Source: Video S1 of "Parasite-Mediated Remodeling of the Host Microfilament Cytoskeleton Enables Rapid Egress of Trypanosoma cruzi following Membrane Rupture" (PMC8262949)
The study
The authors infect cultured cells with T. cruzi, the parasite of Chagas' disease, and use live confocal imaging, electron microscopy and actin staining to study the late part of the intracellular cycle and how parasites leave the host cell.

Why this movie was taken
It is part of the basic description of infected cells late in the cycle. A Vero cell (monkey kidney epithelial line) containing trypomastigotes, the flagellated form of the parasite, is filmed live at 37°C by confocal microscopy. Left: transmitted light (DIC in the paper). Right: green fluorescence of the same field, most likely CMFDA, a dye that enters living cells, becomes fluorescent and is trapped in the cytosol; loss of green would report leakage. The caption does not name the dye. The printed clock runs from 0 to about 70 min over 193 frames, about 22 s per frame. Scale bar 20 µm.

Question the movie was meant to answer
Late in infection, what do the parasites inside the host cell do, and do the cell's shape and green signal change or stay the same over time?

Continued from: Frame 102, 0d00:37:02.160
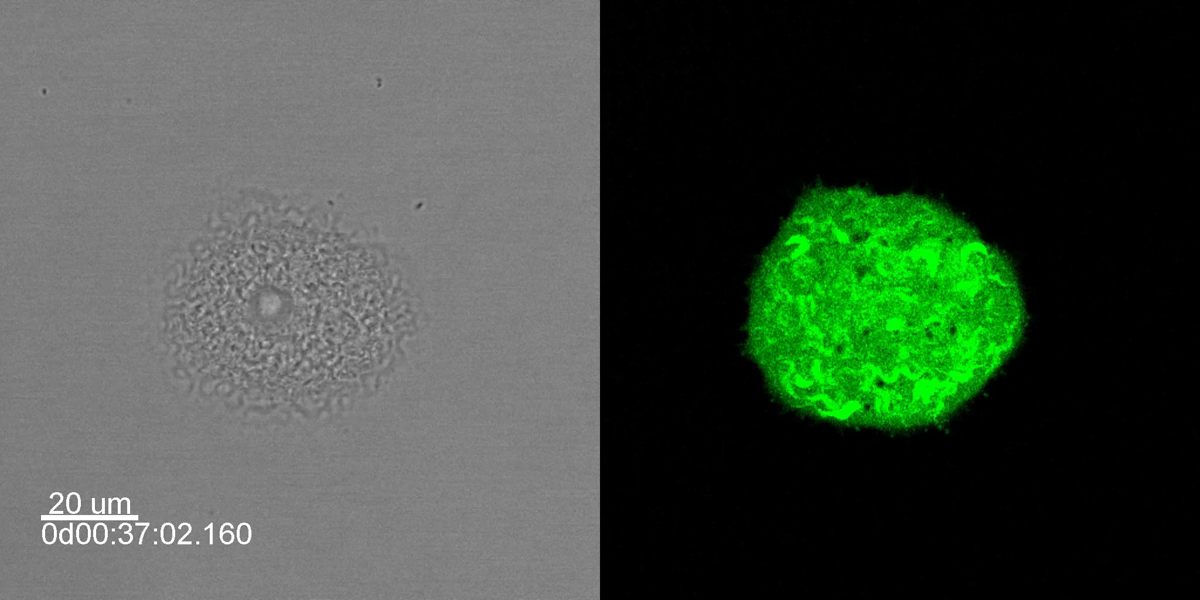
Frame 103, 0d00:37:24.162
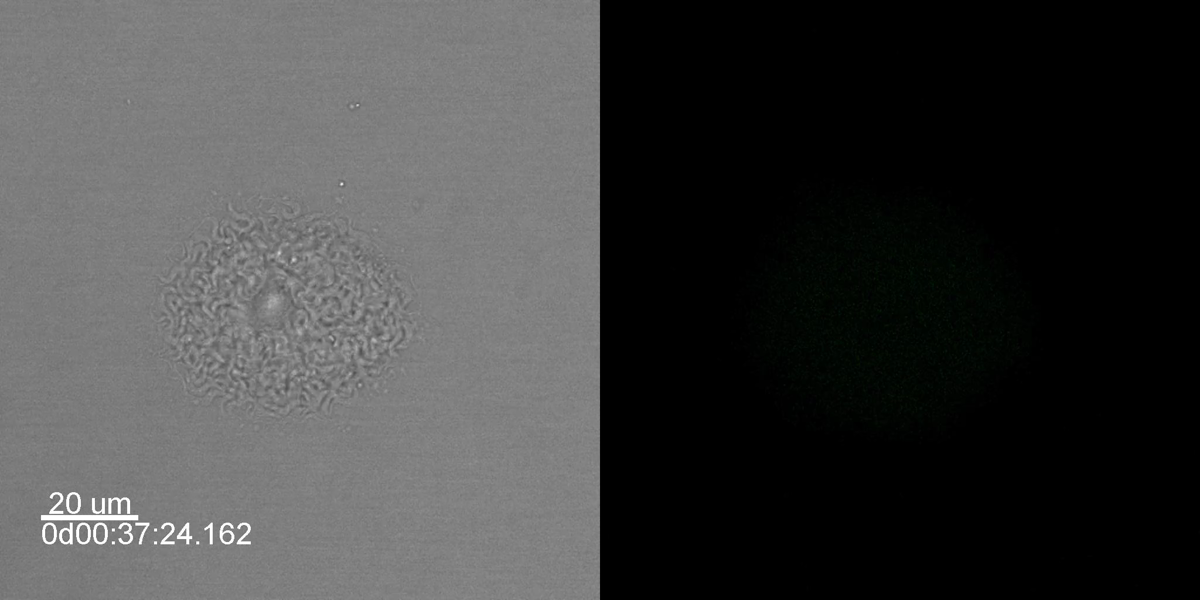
The host has probably not burst, even though almost all of its dye signal vanishes within 22 s, the deepest drop so far. A breach would drain the host cytosol, but each trypomastigote has its own membrane, so dye-loaded parasites should stay bright; instead they fade together with the cytosol. What remains is a faint, soft-edged haze of the same size and position as the host, as expected if the confocal slice has left the cell. Transmitted light supports a focal shift: parasite profiles sharpen and nearby specks change from dark to bright. Simultaneous leakage from host and parasites is less likely, but only recovery of the dye would exclude it.

The sharper transmitted view shows densely packed, wavy trypomastigotes filling the host around its nucleus-like centre and reaching its edge. They have not dispersed into the medium, and the host's width and outline hold, so there is no sign of mass exit.

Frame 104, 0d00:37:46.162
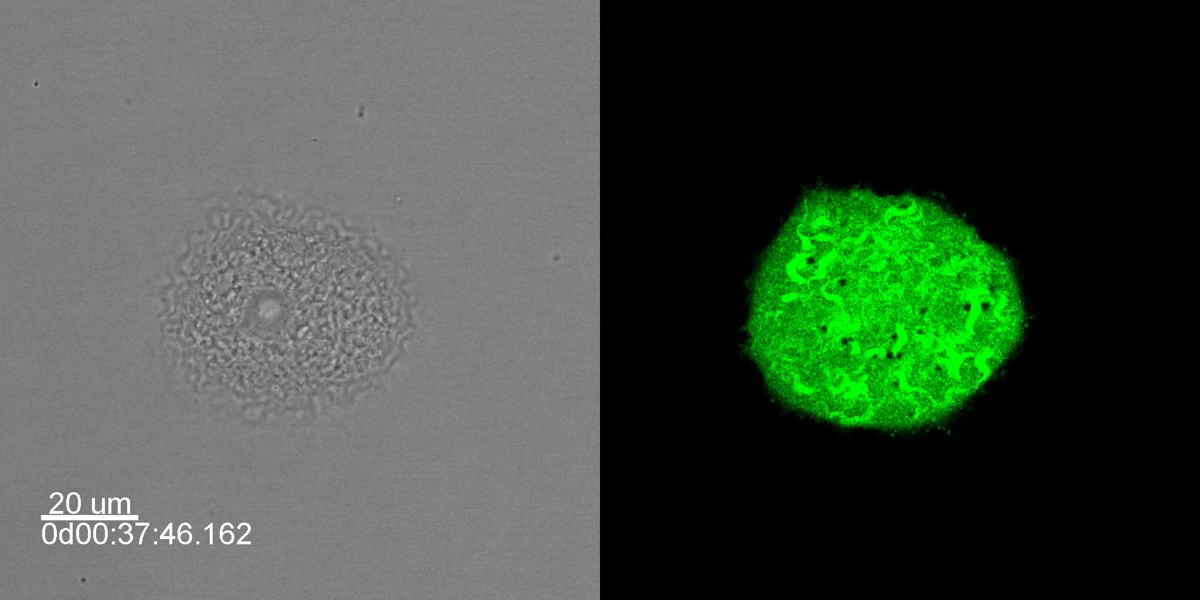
The host never burst: its dye returns in full within 22 s, filling the same outline about 57 µm wide with a sharp edge against dark medium. Lost cytosol could not be regained this way, so the near-blackout at 37:24 was not leakage. Transmitted light changes focus again at the same moment, the parasite profiles blurring and the nucleus-like centre showing a round bright core, which supports the confocal slice having left the cell and come back.

The trypomastigotes are still inside and dye-loaded, so both host and parasite membranes are probably intact. Thick curved bodies, some tapering into thin hooked extensions, cluster inside the upper left margin; another arches beneath the upper edge, and others lie along the lower one. This again fits swimmers turned by the membrane and cortex. Scattered dye-excluding spots, about 1.5–2 µm wide, are probably vesicles or lipid droplets, several lying against parasites. No parasite is seen crossing the edge.

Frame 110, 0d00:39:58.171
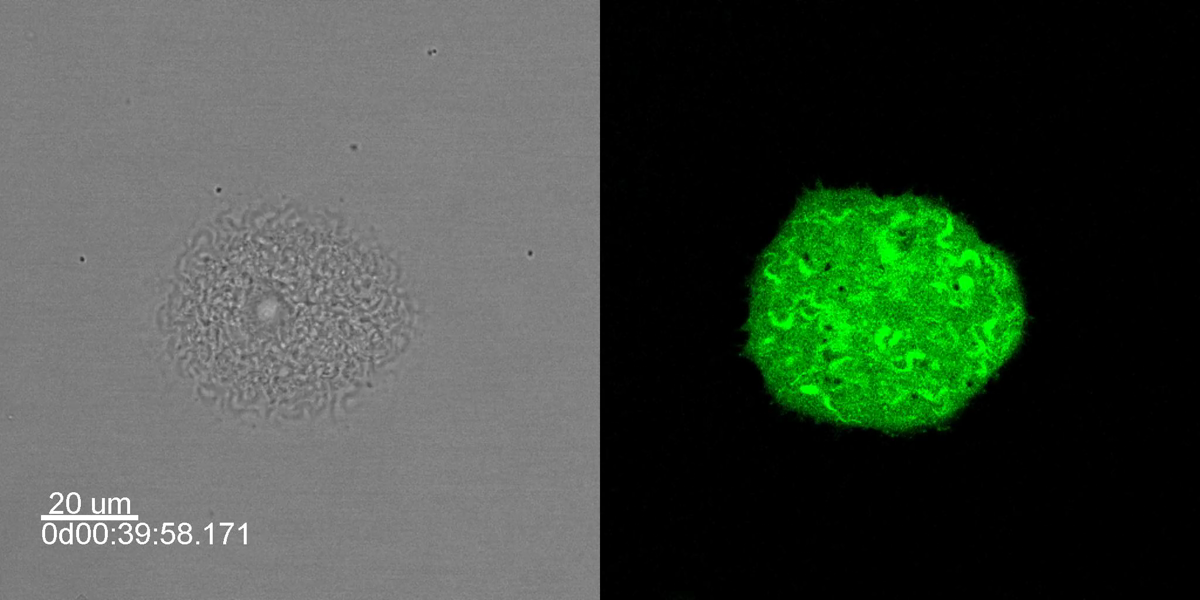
The trypomastigotes gather and scatter within the host, which remains sealed. At 38:08 several wavy bodies lie side by side just inside the lower margin, and 22 s later that group is gone. At 39:36 a bright patch about 15 µm across fills the lower interior and breaks up by 39:58, although the surrounding cytosol dims much less. A fixed host structure would not disperse so fast, so these are probably parasites briefly crowding or overlapping in the confocal slice, then swimming apart.

One body now near the lower left margin is thick at one end and tapers into a thin extension bending along the edge, about 11 µm in all. It fits a swimmer turned by the membrane and cortex.

The host's angular outline and nucleus-like centre hold, and the dye dip at 38:08 recovers. A dye-bright object at the field's lower border from 38:30 to 39:14 is well separated from the host, probably drifting cell material; no parasite is seen crossing the host edge.

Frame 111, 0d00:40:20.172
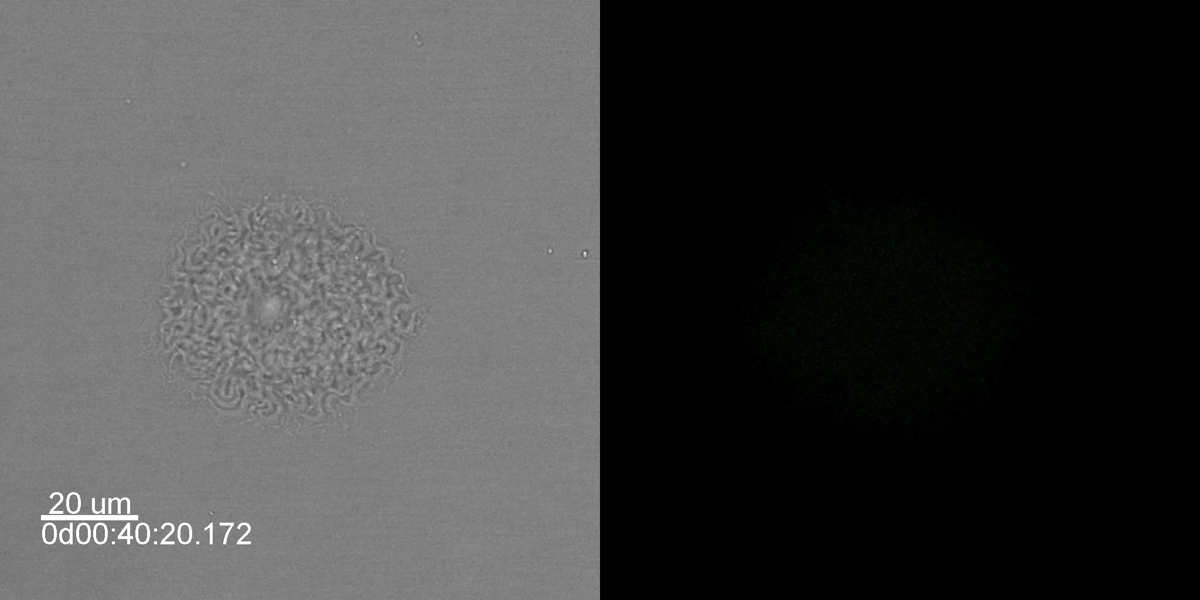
The host has probably stayed sealed, although nearly all its dye signal disappears within 22 s, as it did at 37:24. Cytosol and parasites again fade together, leaving only a faint haze of the host's size. A hole in the host membrane would spill its cytosol but should spare dye held behind each parasite's own membrane. Drifting specks again turn from dark to bright in transmitted light as the parasite profiles sharpen, so the confocal slice has probably left the cell once more. Recovery of the dye would confirm this.

The sharper transmitted view gives a better look at the trypomastigotes. They fill the host right up to its periphery as tightly packed, wavy bodies, and near the lower left margin several bend in loops that follow the edge. This independently supports the idea that the membrane and cortex turn them. The host remains about 55 µm across with its nucleus-like centre in place, and no parasites have spread into the medium.

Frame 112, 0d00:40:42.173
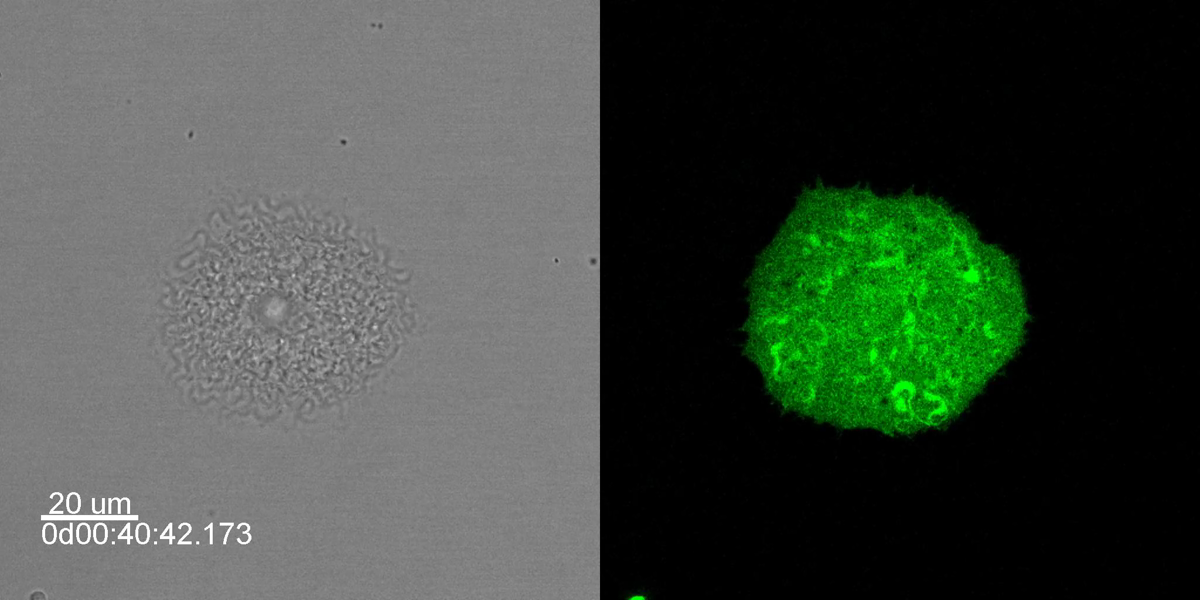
The host has kept its membrane sealed: most of its dye signal, about 80% of the level at 39:58, returns within 22 s to the same angular outline, about 58 µm wide. Lost cytosol could not be regained this way, so the blackout at 40:20 was not leakage. The remaining shortfall comes with a sharp, spiky, slightly broader outline and few bright bodies, so the slice is probably still low in the cell. Drifting specks turn dark again in transmitted light, as expected if the confocal slice left the cell and came back.

Inside the lower right margin, a thick C-shaped body gives off a fine thread that curves along the edge to a second hooked body. Together they follow a path of roughly 20–25 µm, so this could be one strongly bent trypomastigote or two whose bodies and flagella overlap. Either fits swimmers confined and turned by the membrane and cortex. Near the upper right margin, a compact bright body carries a wavy extension about 10 µm long, another probable parasite.

A round, dye-bright object lies at the field's lower border, far from the host, perhaps the one seen there at 38:30. It is probably a drifting cell or fragment, since no parasite is seen crossing the host edge.

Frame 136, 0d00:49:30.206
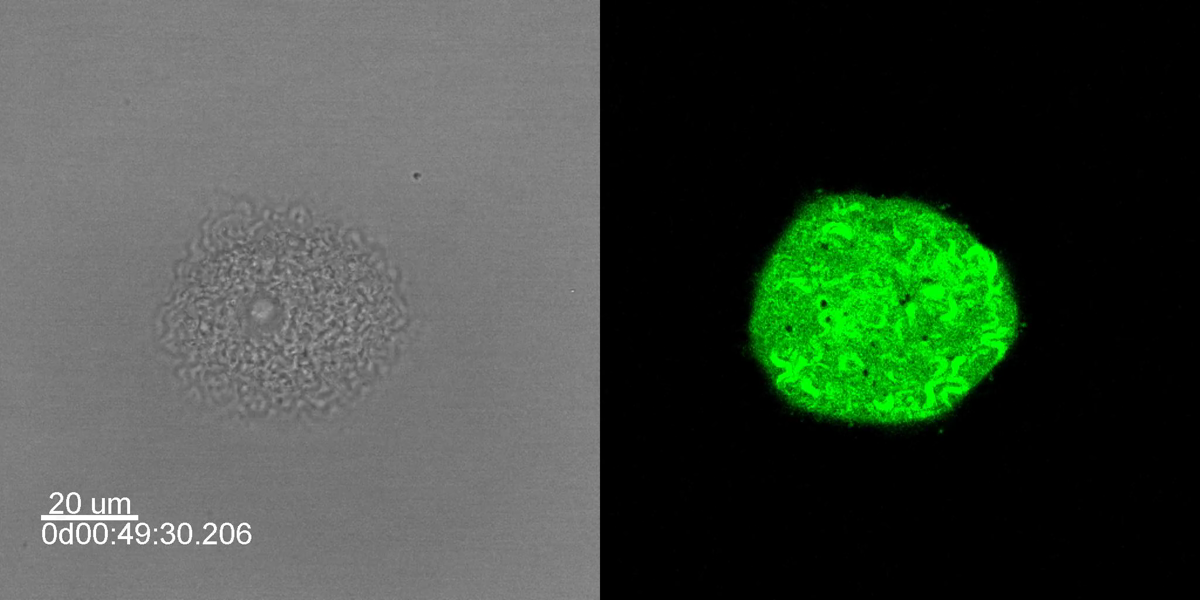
The trypomastigotes keep swimming inside a host that stays sealed for nearly nine more minutes. They now crowd the right and lower margins as S-shaped and hooked bodies about 2 µm thick, in different arrangements each time. At 46:34 one long, wavy body lies along the left edge and another along the upper edge, again probably swimmers turned by the membrane and cortex.

One bright rounded body, about 5 µm across, stays almost in place in the upper interior from 43:38 to 48:02. It could be a coiled parasite, a remaining amastigote or a host structure, so my earlier view that such blobs are mostly swimmers does not cover them all.

The cytosol and parasites brighten together from about 43:38, while marginal spikes give way to a smooth, soft edge, and the dye-filled outline narrows by about 3 µm. The confocal slice has probably risen through a dome-shaped host; true retraction is less likely because the transmitted-light width barely changes. The nucleus-like centre shifts 2–3 µm. No parasite is seen leaving.

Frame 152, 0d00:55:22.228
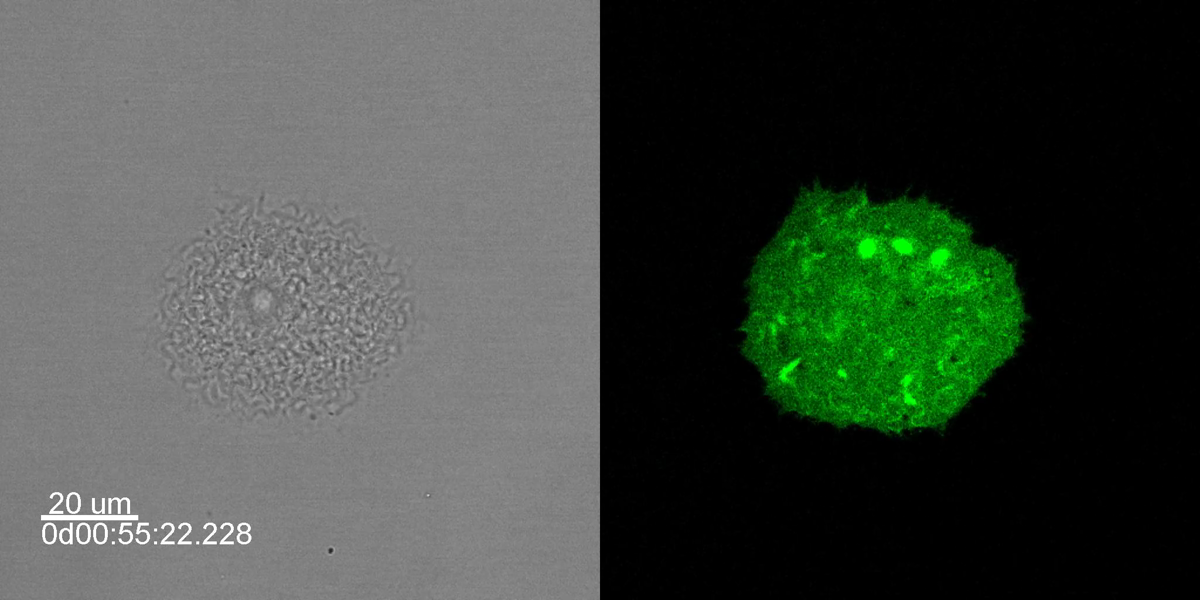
The host stays sealed while trypomastigotes swim inside it, and some of its contents now look like long-term residents rather than swimmers. Two rounded, dye-bright bodies, about 4 µm across, lie in the upper interior at 50:36, and a pair sits within about 1 µm of the same sites now, with a third beside it. One of these sites is close to where a rounded body stood from about 43:38. A similar pair lay above the cell centre at 7:20, so my preference at 10:38 for coiled or overlapping swimmers was too strong. Remaining amastigotes fit this size and stillness, but host structures or resting parasites are possible.

Swimmers continue to regroup: wavy bodies crowd the lower left at 51:20, and by 53:32 hooked ones curve just inside the left margin.

The dye-filled outline regains about 58 µm, so the earlier narrowing was mostly not lasting retraction. However, shallow indentations now mark the upper and upper right margins, where the edge has drawn in by about 1 µm since 40–44 minutes. Current dimming accompanies a sharp, spiky edge and fewer visible swimmers, while transmitted light still shows parasites packing the host. A lower slice is more likely than leakage, pending recovery. No parasite is seen leaving.

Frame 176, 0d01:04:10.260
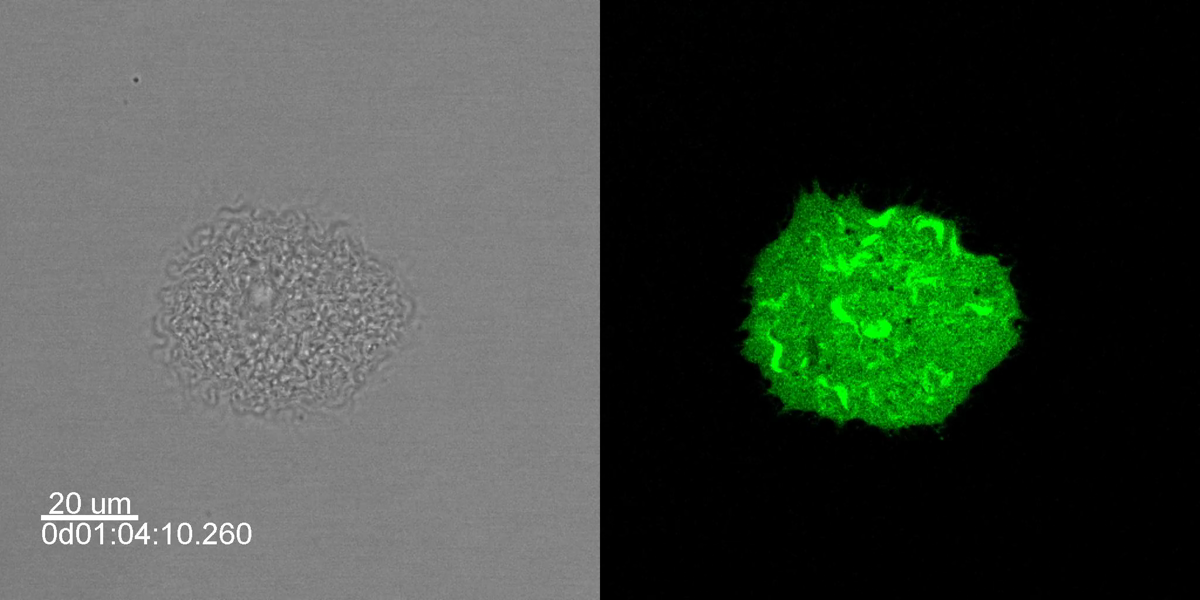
The host is still sealed at 64 minutes, but it has begun to retract along its upper side while trypomastigotes circulate inside. Dye recovers from the 55:22 dimming, so that dip was not leakage. The outline stays about 57 µm wide, yet the upper right notch has deepened, the edge there has drawn in by 1–3 µm, and the projected dye-filled area has fallen by about 5%. Fine threads stand outside the upper margin where the edge used to be, as retraction fibres would.

At 58:18 looped and curled bodies crowd the lower and left margins, but by 61:14 few remain in the slice. Now an arched body follows the notch and an S-shaped one lies along the lower left, again as if the membrane and cortex turn them. Near the cell centre, a thick body tapers into a fine thread, about 10 µm in all, as expected of a trypomastigote.

The rounded bodies behave in mixed ways. The row of three breaks up after 55:22, but one body recurs at its site until about 57:12, some 14 minutes after a body first stood there; similar ones later lie at the upper right margin, lower left and centre. Non-swimming amastigotes occasionally pushed about by the traffic could explain this, as could host structures or resting trypomastigotes. No parasite is seen leaving.

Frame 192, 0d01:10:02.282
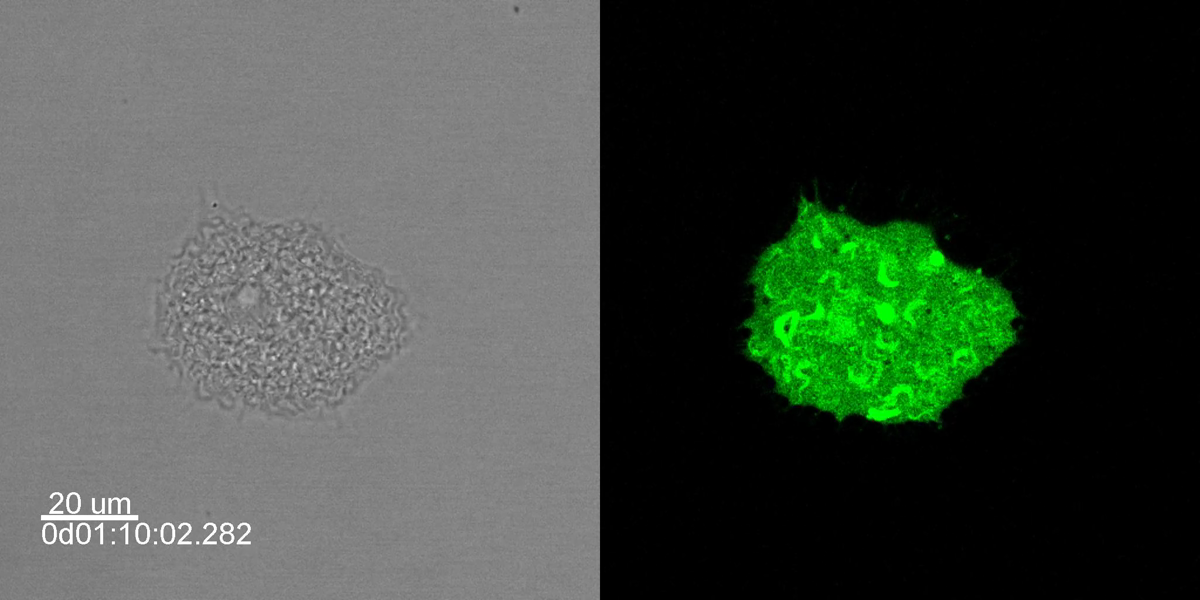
The host reaches the end of this 70-minute record still holding its dye, with trypomastigotes swimming inside, but it is now clearly retracting. Its upper and upper right margins draw in by about 3–6 µm after 64 minutes while its left side stays almost fixed, and its projected dye-filled area shrinks by about 13%. The notch widens into a broad concavity in both dye and transmitted light, and the lower edge becomes scalloped. Rows of fine threads remain outside where the upper edge used to be, as expected of retraction fibres on a cell that is losing adhesion or contracting. A focal shift could not leave these behind, and the shrinkage continues through both bright and dim exposures. Whether it is a step toward exit, a response to the parasite load or a response to imaging cannot be told here.

Parasites crowd the lower margin and curve just inside the upper right at 66:00, and new looped and C-shaped bodies now lie by the left and lower edges. Dye dims at 67:06 but recovers by 68:12, again arguing against leakage. A rounded bright body, about 3–4 µm across, lies just inside the concavity at 68:56, 69:40 and 70:02. It may be an amastigote, a coiled parasite or a host structure.

Vigorous parasite movement therefore has not ruptured the host within this record. No parasite is seen leaving, so the trigger for exit remains unresolved.

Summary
A Vero cell near the end of infection acts as a sealed container for motile *T. cruzi* trypomastigotes. Transmitted light shows wavy parasite profiles packing it from the start. Dye-bright curved bodies, probably parasites that trapped the dye themselves, change place and bend between exposures 22 s apart throughout, too fast for passive drift and probably driven by flagella. Many curve along the margin, as if the membrane and cortex turn them. Fine threads cross the edge and disappear again (about 4:46, 6:58, 11:00), probably flagella or parasite tips probing outward. No parasite is seen leaving; a free body touching the host at 25:18 probably came from outside the field.

The dye repeatedly dims and recovers, and nearly vanishes at 37:24 and 40:20. Each blackout reverses within 22 s as transmitted-light focus changes, so a focal shift is more likely than leakage. In other movies of this study (Videos S2 to S4), real release drains the cytosol but leaves nucleus and parasites bright, unlike these blackouts. The host keeps its overall form for most of the hour, shrinking only slowly. From about 55–60 minutes it retracts faster along its upper and upper right margins, leaving fine threads outside.

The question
The movie answers this partly, and clearly on gross dye retention. The parasites probably swim and press against the host edge throughout, as the changing bodies at 0:00, 37:02 and 70:02 show, but 22 s sampling prevents tracking individuals. Host shape is stable at first, then changes: projected area falls from about 2,330 to 2,170 µm² by 57 minutes and to about 1,790 µm² at 70:02, while width falls only from 60 to 56 µm. Dye brightness fluctuates, yet the cytosol is still filled and sharply bounded at the end, so lasting gross leakage is excluded. The brightest exposures are about 20% dimmer in the last six minutes than in the first eleven; bleaching or a changed slice could explain this, and a slow small leak is not excluded. One cell, with no exit, cannot show what triggers release.

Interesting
1. The nucleus-like centre shifts about 10 µm between 10:38 and the last minutes, mostly before the host's late retraction, while the left margin stays fixed. Parasite traffic may push a poorly anchored nucleus, or the host cytoskeleton may be weakened. The displacement is fairly certain; identity and cause are not. A DNA dye, labelled microtubules and immobilised parasites would test this.

2. The upper right margin draws in by about 3–6 µm after 64 minutes and the lower edge becomes scalloped, leaving threads that resemble retraction fibres. The host may be losing adhesion or contracting before exit, or reacting to long imaging. The retraction itself is well supported; its cause is not. Labelled actin and focal adhesions, myosin inhibition and uninfected controls imaged equally long would test it.

3. Rounded bright bodies, 3–5 µm across, appear among the swimmers, and one recurs at the same interior site for about 14 minutes (43:16–57:12). They could be remaining amastigotes, since some are known not to divide with their neighbours (PMC5906098). In one other movie (Video S3) rounded dye-bright bodies stay beside the nucleus as parasites leave, which favours host structures or immobile parasites. Confidence is low. Stage-specific antibodies, host organelle markers and parasites with labelled flagella, imaged faster in three dimensions, would distinguish them.

